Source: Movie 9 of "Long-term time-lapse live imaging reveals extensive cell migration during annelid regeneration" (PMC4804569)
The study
The authors paralyse adults of the small transparent freshwater annelid Pristina leidyi with tetrodotoxin, amputate the front or rear end, mount the worms in agarose, film regeneration, and track individual cells in cut and uncut worms.

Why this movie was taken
It gives a close view of cells on the dorsal surface of the ventral nerve cord in a worm whose posterior end was removed (cuts of this kind were made after segment 14). Transmitted-light DIC, slide-and-oil mount, compound microscope; no fluorescent label, so colours are not markers. Worms were mounted in lateral view, anterior left, posterior (wound side) right. Green and magenta arrowheads were added by the authors to point out individual cells. Z-stacks (3 µm steps) were acquired every 2 min; the clip appears to show one focal plane. Its playback interval, exact time after amputation and scale are not stated; no clock or scale bar is visible in the frames supplied.

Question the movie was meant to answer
What do individual cells on the nerve cord surface do after posterior amputation, and how do they behave relative to the wound?

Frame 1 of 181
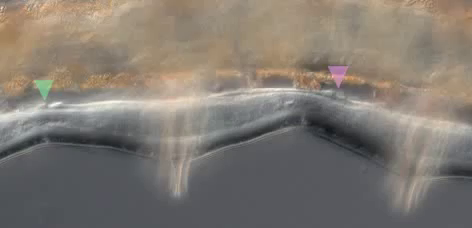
This is the ventral trunk of a living *Pristina* that has lost its posterior end; the parent movie's wider view puts the wound about 200 µm, or nearly two segments, beyond the more posterior chaetal bundle. The ventral nerve cord, a ganglionated tract of neurons and axons that normally coordinates movement and chaetae, runs lengthwise just inside the ventral body wall. Above it lies the fluid-filled coelom, a thin gap here, and then the gut, whose granular outer coat is probably chloragogen tissue. Two bundles of ventral chaetae, emerging through the body wall about 117 µm apart, mark successive segments. Tetrodotoxin blocks voltage-gated sodium channels and so silences muscle-driving nerve activity, which should let cell movement be separated from whole-body movement.

The cord's dorsal surface faces the coelom, offering a substrate along which cells could travel. Annelids regrow a tail from a blastema at the wound, and cell movement toward a cut appears to be general in annelids (PMC8392629); whether these cells do so is the question here.

At the start, the two cells flagged by the authors, one anterior and one more posterior, appear as small, low bodies against the cord's dorsal edge, more than a segment's length apart. The authors call such cells neoblast-like "sliders" in the parent movie, a name based on form and movement, since no marker reports identity here. One frame cannot show whether either is moving, or which way.

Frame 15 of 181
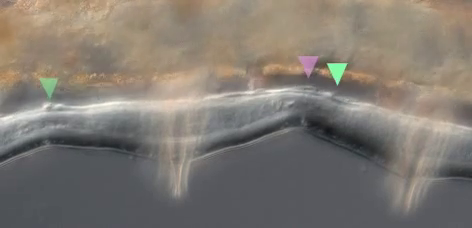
The posterior flagged cell is crawling along the cord's dorsal surface toward the head, away from the wound. It has advanced steadily by roughly an eighth of a segment while the chaetal bundles and cord beneath stayed put, so the cell itself is moving, not the worm or the tissue. It stays against the cord and flattens from a small bump to a low profile, which fits adhesive, probably actin-driven crawling better than drift in coelomic fluid. By contrast, a granular clump beside it in the coelom disappeared within the first few frames, probably a free coelomocyte or a shifting fold of gut coat.

The anterior flagged cell is more compact and rounded but has moved posteriorly only slightly, too little yet to call migration. A third cell, just posterior to the crawling one, is newly flagged; its direction is not yet clear. So amputation has not oriented every cell here toward the wound; some may be patrolling, as immune-like cells do.

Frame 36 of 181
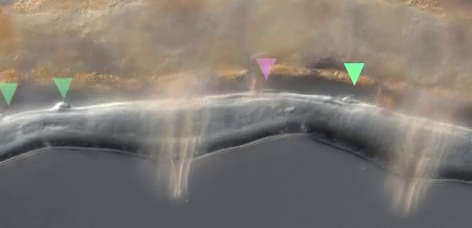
Cells on the nerve cord are now clearly migrating in both directions. The cell heading toward the head has crawled steadily for nearly a fifth of a segment, humping up and then flattening to a thin profile. The cell just behind it, whose direction was undecided, moves toward the wound, and the gap between them has roughly tripled. Such opposite movement on one stationary cord rules out tissue drag or a shared coelomic current, and supports active crawling by each cell.

The anterior cell's slow posterior shift has continued, so it now counts as migration. Both wound-directed cells travel less than half as far as the headward one, with pauses and slight backsteps, and both bulge up as compact bodies. A fourth flagged cell has begun entering from the anterior edge, also moving posteriorly.

Three of the four flagged cells thus head woundward, which may reflect a wound cue, but authors' selection and the lack of an uncut comparison here leave that open. The faster, flatter cell may be a different type.

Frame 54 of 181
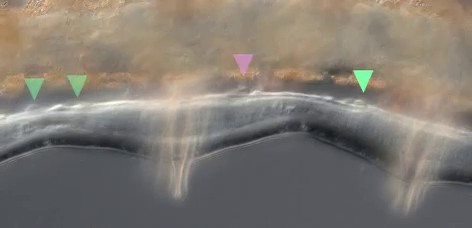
The cells keep crawling in opposite directions along the stationary nerve cord, and the newest wound-directed cell now matches the headward one. Since entering from the anterior edge it has moved posteriorly about a ninth of a segment, while the headward cell advanced about a tenth. The anterior cell ahead of it first gained about as much, then slipped back by roughly a third of that, so the gap between them narrowed. The posterior wound-directed cell retreated briefly before moving on. Such uneven progress suggests repeated attachment and release by each cell.

The anterior cell also flattens as it moves off a bright body that stays fixed on the cord, so part of its earlier rounded bump was that second, resident body, over which it had crawled. Its low profile weakens my suggestion that speed and flatness mark the headward cell as a different type; they may be changing states of crawling.

Twice, a pigmented granular body beside a paler one appeared briefly in the coelom, then was gone, probably free coelomocytes or shed chloragogen cells carried by fluid, unlike the adherent crawlers.

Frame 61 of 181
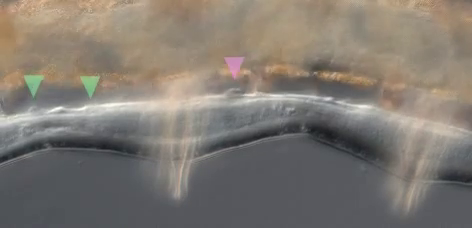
The migrating cells are each running their own stop-and-go cycle. The cell that last entered from the anterior edge has stalled on the cord, while the wound-directed cell ahead of it, which had been slower, gained about a twentieth of a segment. Their gap has therefore widened again. This reversal of pace argues that speed reflects each cell's momentary grip and protrusion rather than a fixed difference between them, or one wound signal setting a common rate.

The headward cell keeps going, though by only about a twenty-seventh of a segment, and now arches up from the cord as a small hump, probably a contracting phase before it spreads again.

The posterior wound-directed cell held still, then edged woundward; its distinct bump was lost against the cord surface and the authors stopped flagging it. It probably flattened or crawled around the cord out of the focal plane; nothing here shows it dying or reaching the wound.

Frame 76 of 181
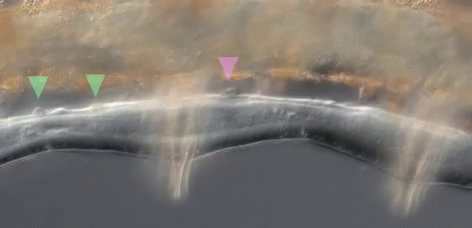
The flagged cells are all still crawling, but in short steps that are not synchronised. The cell that entered from the anterior edge ends its stall with one small woundward move, then holds. The wound-directed cell ahead of it gains mostly in other frames, so each advances by about a fortieth of a segment and their spacing barely changes. Staggered steps fit separate cycles of protrusion, grip and release in each cell rather than a shared tissue shift.

The headward cell has slowed sharply. It gains about as little as the others, mostly early on, and then nearly stops as a compact hump. Its earlier lead was therefore not a fixed property. It is nearing the next chaetal bundle, whose tissue might obstruct it, though an ordinary pause is equally possible.

Twice, a rounded, pigmented body swept tailward through the coelom just above the cord over a few frames, probably free cells carried by the fluid. The crawlers kept their places, as expected if they are anchored to the cord.

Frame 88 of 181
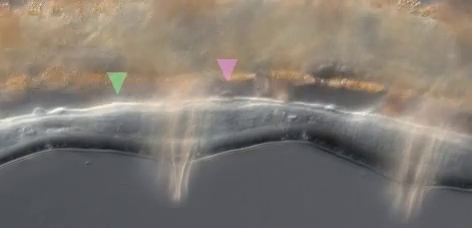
The leading wound-directed cell has entered a run. It crawls posteriorly along the nerve cord by about a tenth of a segment, four times its previous gain, with only one brief slowing. It stays low against the cord, which suggests well-gripped, spread crawling. The cell behind it edges woundward by about a seventieth of a segment and then stalls. The authors drop its flag, yet a bump remains there, so it has probably paused rather than died or left.

The headward cell makes no net progress. It shifts slightly toward the head as a thin, tilted body, then returns, now looking partly raised from the cord. It may be losing grip or probing the coelom. It stops short of the chaetal bundle, so obstruction remains unproven.

Directional bias persists while pace varies, consistent with a shared cue acting on independently cycling cells, though still not evidence for one. Pigmented bodies come and go in the coelom just behind the headward cell, probably loose cells, and none is seen sticking to the cord.

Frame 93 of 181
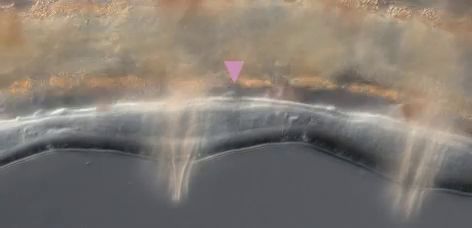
The cell that had been travelling toward the head now reverses: after holding still, it shifts toward the wound by about a thirty-fifth of a segment, undoing little of its earlier advance. It is still tilted and partly raised from the cord. Because the chaetal bundles and a low bright body on the cord behind it do not move, the cord is not carrying it. The gut coat, however, slides toward the tail over the last frames, so gut or fluid motion could have nudged a poorly gripped cell; active turning is equally possible. My statement that directional bias persists therefore no longer holds firmly for this cell.

The leading wound-directed cell slows to small steps, gaining about a fiftieth of a segment as it nears the chaetal bundle. It stays very low, then loses its flag. It has probably flattened or left the focal plane; no death or detachment is visible.

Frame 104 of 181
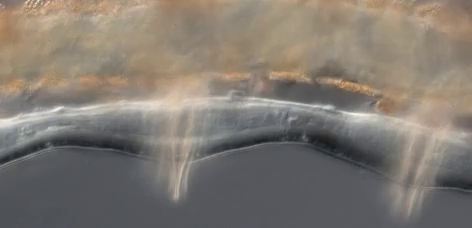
The flagged cell that had reversed now holds its place on the nerve cord, neither resuming its headward crawl nor continuing toward the wound. Within the first few frames the gut coat slides back toward the head by about a ninth of a segment, then stays nearly still, yet the cell does not follow. This weakens my suggestion that gut or fluid motion had nudged it; it probably still has a foothold on the cord, though partly raised. By the end it changes from a thin, tilted body to a blockier bump, perhaps contracting between crawling phases. Its flag disappears late, but the cell is still visible, so its fate remains open.

The pigmented bodies just behind it and near the posterior chaetal bundle shift headward with the gut coat and persist. These, at least, are probably attached to the gut or its vessels, so my earlier reading of such bodies as loose coelomic cells was too broad.

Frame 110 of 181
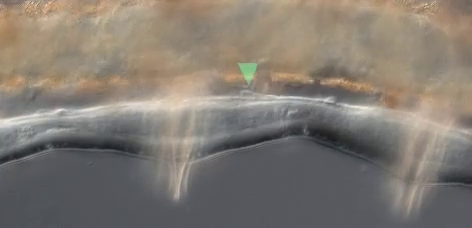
The cell that once led the headward crawl is now moving toward the wound. Having held its place, it advances steadily along the cord by roughly a twentieth of a segment, and its blocky bump lowers into a longer body against the cord, as expected if it has regained grip and spread again. Meanwhile the gut coat only jitters back and forth, and a low bright body on the cord behind it stays at the same level, so neither gut motion nor sliding cord tissue explains the shift. Active turning now looks the better account of its earlier reversal. The authors flag it again, consistent with its still being alive and migrating.

A cell can thus change direction on the same cord, so heading is not a fixed cell type. A wound cue or random patrolling could both produce this turn. At the end the body wall and cord bow slightly toward the gut, narrowing the coelom, probably residual body-wall or gut movement; this bending runs across the cell's path, not along it.

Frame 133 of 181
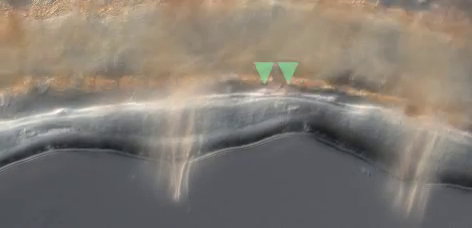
The cell that had turned around keeps crawling toward the wound, then pauses. It gains about a fourteenth of a segment along the cord, most of it in one early burst, then holds as a low body for roughly the second half of the interval. Late on, the gut coat and the pigmented body near the posterior chaetal bundle slide tailward, yet the cell does not follow. That separation in time supports active crawling followed by a gripped pause, and makes a passive push unlikely.

The authors now flag a second cell about a tenth of a segment closer to the wound. The paused cell's outline first stretches woundward as one long low body, then appears as two bodies side by side, and the second flag marks the leading one. It may be a neighbour that had been overlapping, or a daughter; no rounding up for division is seen, and pinkish gut-associated material blurs the view. It then edges posteriorly, too little to call migration.

Closer to the wound, the low bright body briefly rises into a bump, then flattens without clear net movement. It is probably itself a cell, so my earlier use of it as a cord landmark was weaker than the chaetal bundles.

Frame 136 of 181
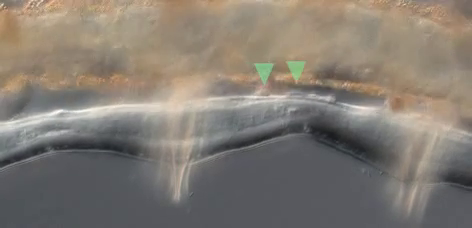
The newly flagged cell now moves clearly toward the wound, so the shift I called too small to be migration was probably the start of a run. Judging mainly by the authors' flag, it gains about a twenty-eighth of a segment, slowly at first and fastest in the last step, while lying very low against the nerve cord. Over the same interval the gut coat, with its pigmented body near the posterior chaetal bundle, slides headward by roughly a sixteenth of a segment. The cell moves against that slide, so gut drag cannot explain its advance; gripping the cord and crawling probably can.

The cell that turned around earlier stays paused. It slips slightly headward, returns, and gathers into a small upright hump, probably contracted and still anchored. The gap between the two widens by about a third, again showing that neighbours on one cord start and stop independently. The coelom beside them also opens slightly as the gut coat shifts, which clears the overlapping gut-associated material.

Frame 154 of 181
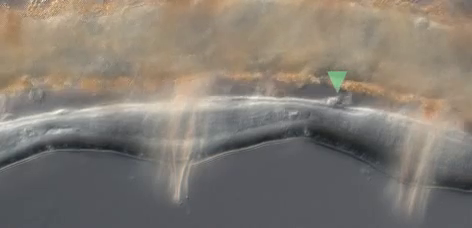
Both flagged cells run toward the wound, and the follower catches the leader. Judging mainly by the authors' flags, the leader gains about a sixth of a segment, then stops for the last few frames. The turned-around cell stays paused at first, then covers nearly a third of a segment in one burst of about 14 minutes, roughly 2.5 µm per minute. It draws level with the leader, the two bodies overlap, and only one flag remains. Which cell keeps the flag is unclear; no fusion or death is visible.

The gut coat slides tailward as this burst begins, but the cell travels much farther than the gut wall shifts, and the leader was already moving, which favours crawling.

The bright far end of the low strip at the leader's position barely advances until late, and the strip gathers into a rough, compact hump as the follower arrives. The leader may be pulling its body up to an anchored front, or the cells may be piling up against another, stationary one. A clear extension toward the wound at the end could be a new protrusion or that neighbour.

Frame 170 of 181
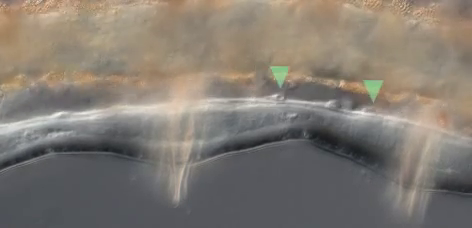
Wound-directed traffic along the nerve cord continues as a relay of separate runs. The leading flag gains roughly a seventh of a segment, with one backstep. A second cell, first flagged just tailward of the anterior chaetal bundle, sprints more than half a segment, about 66 µm in 22 minutes or 3 µm per minute, slowing as it reaches a low hump. That is several times faster than the early headward cell, and the longest unbroken run so far. It may be a newcomer, since it starts behind where the turned-around cell was last followed.

That hump stays put as the leader moves beyond it, so the rough body I attributed to the leader probably included another, stationary cell. When the sprinter arrives, the hump briefly broadens, then becomes compact again and the flag disappears. The cell may have stopped there or crawled past, leaving the later leader's identity uncertain; fusion is not shown.

Another flagged cell first holds still, then runs woundward by about a seventh of a segment. The chaetal bundles and cord stay put, so crawling remains likeliest. Repeated woundward runs strengthen the local bias, but not proof of wound attraction.

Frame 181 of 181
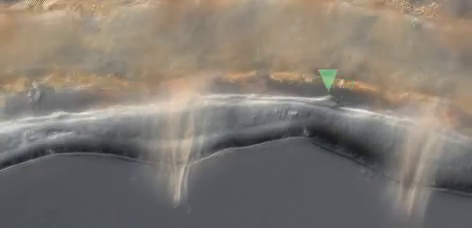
Cells on the nerve cord are still streaming toward the wound, and a common halting place has become apparent. The flagged cell nearer the tail gains about a fourteenth of a segment before its flag disappears just short of the chaetal bundle. The cell behind it runs about a quarter of a segment to the low hump and stops there. A third, newly flagged cell then follows the same path, covering nearly a third of a segment in about 10 minutes and slowing as it reaches the same place. The gut barely moves, so these are active runs.

The hump lengthens into a strip, then ends with a tip lifted off the cord, perhaps cells overlapping or a contracting edge losing grip. Only one flag remains, on the last arrival, so which cell survives as a distinct body is unclear; fusion is not shown. The halting place lies where the low bright body has sat, so successive cells may be pausing against a resident cell or at an adhesive spot.

Overall, individual cells migrate, pause and can reverse, with mostly woundward traffic late on. Without an uncut comparison in this movie, attraction to the wound remains unproven.

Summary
The nerve cord's dorsal surface, facing the coelom, serves as a substrate on which individual cells crawl, probably by cycles of protrusion, grip and contraction. The chaetal bundles and cord stay nearly fixed lengthwise while cells move in both directions and the gut coat slides separately, so neither tissue drag nor a shared current explains the traffic.

The parent movie, with the same flags frame for frame, carries a clock running from about 2 to 8 hours, so each frame is 2 minutes; the clock is probably time after amputation. From frames 1 to 61, one cell crawled nearly half a segment toward the head (about 53 µm at 0.4 µm per minute), while another moved about a fifth of a segment toward the wound and others followed more slowly. From frames 61 to 93, cells stalled and restarted independently, one made a run toward the wound, and the headward cell stopped and began to reverse. From frames 93 to 136, it held, then crawled woundward. From frames 136 to 181, woundward runs dominated, the longest covering more than half a segment (about 66 µm) in 22 minutes, roughly 3 µm per minute, and several cells slowed at one low hump.

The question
The movie answers this partly. It clearly shows cells migrating individually along the cord, in uneven steps, both away from the wound (frames 1–61) and toward it (in every phase, and mainly from frame 106 on). Changes between bump and low profile suggest adhesive crawling.

It does not show that the wound attracts cells. The authors chose the flagged cells, the wound is out of view, and no uncut worm is shown here. In the authors' companion tracings, cells of this "slider" class also move in an uncut worm, but far fewer slider positions are plotted than in a posteriorly cut worm; one animal each, so this supports increased traffic after cutting without proving attraction. The authors call the cells neoblast-like, but no marker tests that here. Arrival at the wound and contribution to the blastema are also unseen. Vanishing flags leave several fates open.

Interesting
1. One cell turned from headward to woundward crawling (frames 88–110). Heading may be a changeable state, responding to a cue or to random search. Confidence is fairly high: the flag lapsed for only four frames, the same hump stays visible through them, and the authors then mark it in the style used for woundward cells. What happened around frame 128, when one long body became two, is less certain. Test: sparse photoconversion and 3D tracking in cut and uncut worms.

2. Woundward cells slowed at the same low hump in mid-segment (frames 150–181), where a bright body had sat since about frame 12. A similar fixed body lay in the next segment toward the head, and a crawling cell passed over it (frames 30–44). These could be resident cells, adhesive sites or crowding points. Confidence is moderate that a halting site exists, low about its cause. Test: membrane labelling, electron microscopy, and ablating the hump.

3. The gut coat repeatedly slid headward and tailward (for example by about a tenth of a segment around frames 91–97) despite tetrodotoxin. Gut muscle may contract without sodium-channel-driven nerve activity, although residual body movement could contribute. Confidence is high for the sliding, low for its source. Test: calcium imaging of gut muscle, and calcium-channel blockers, checking whether cell crawling persists.

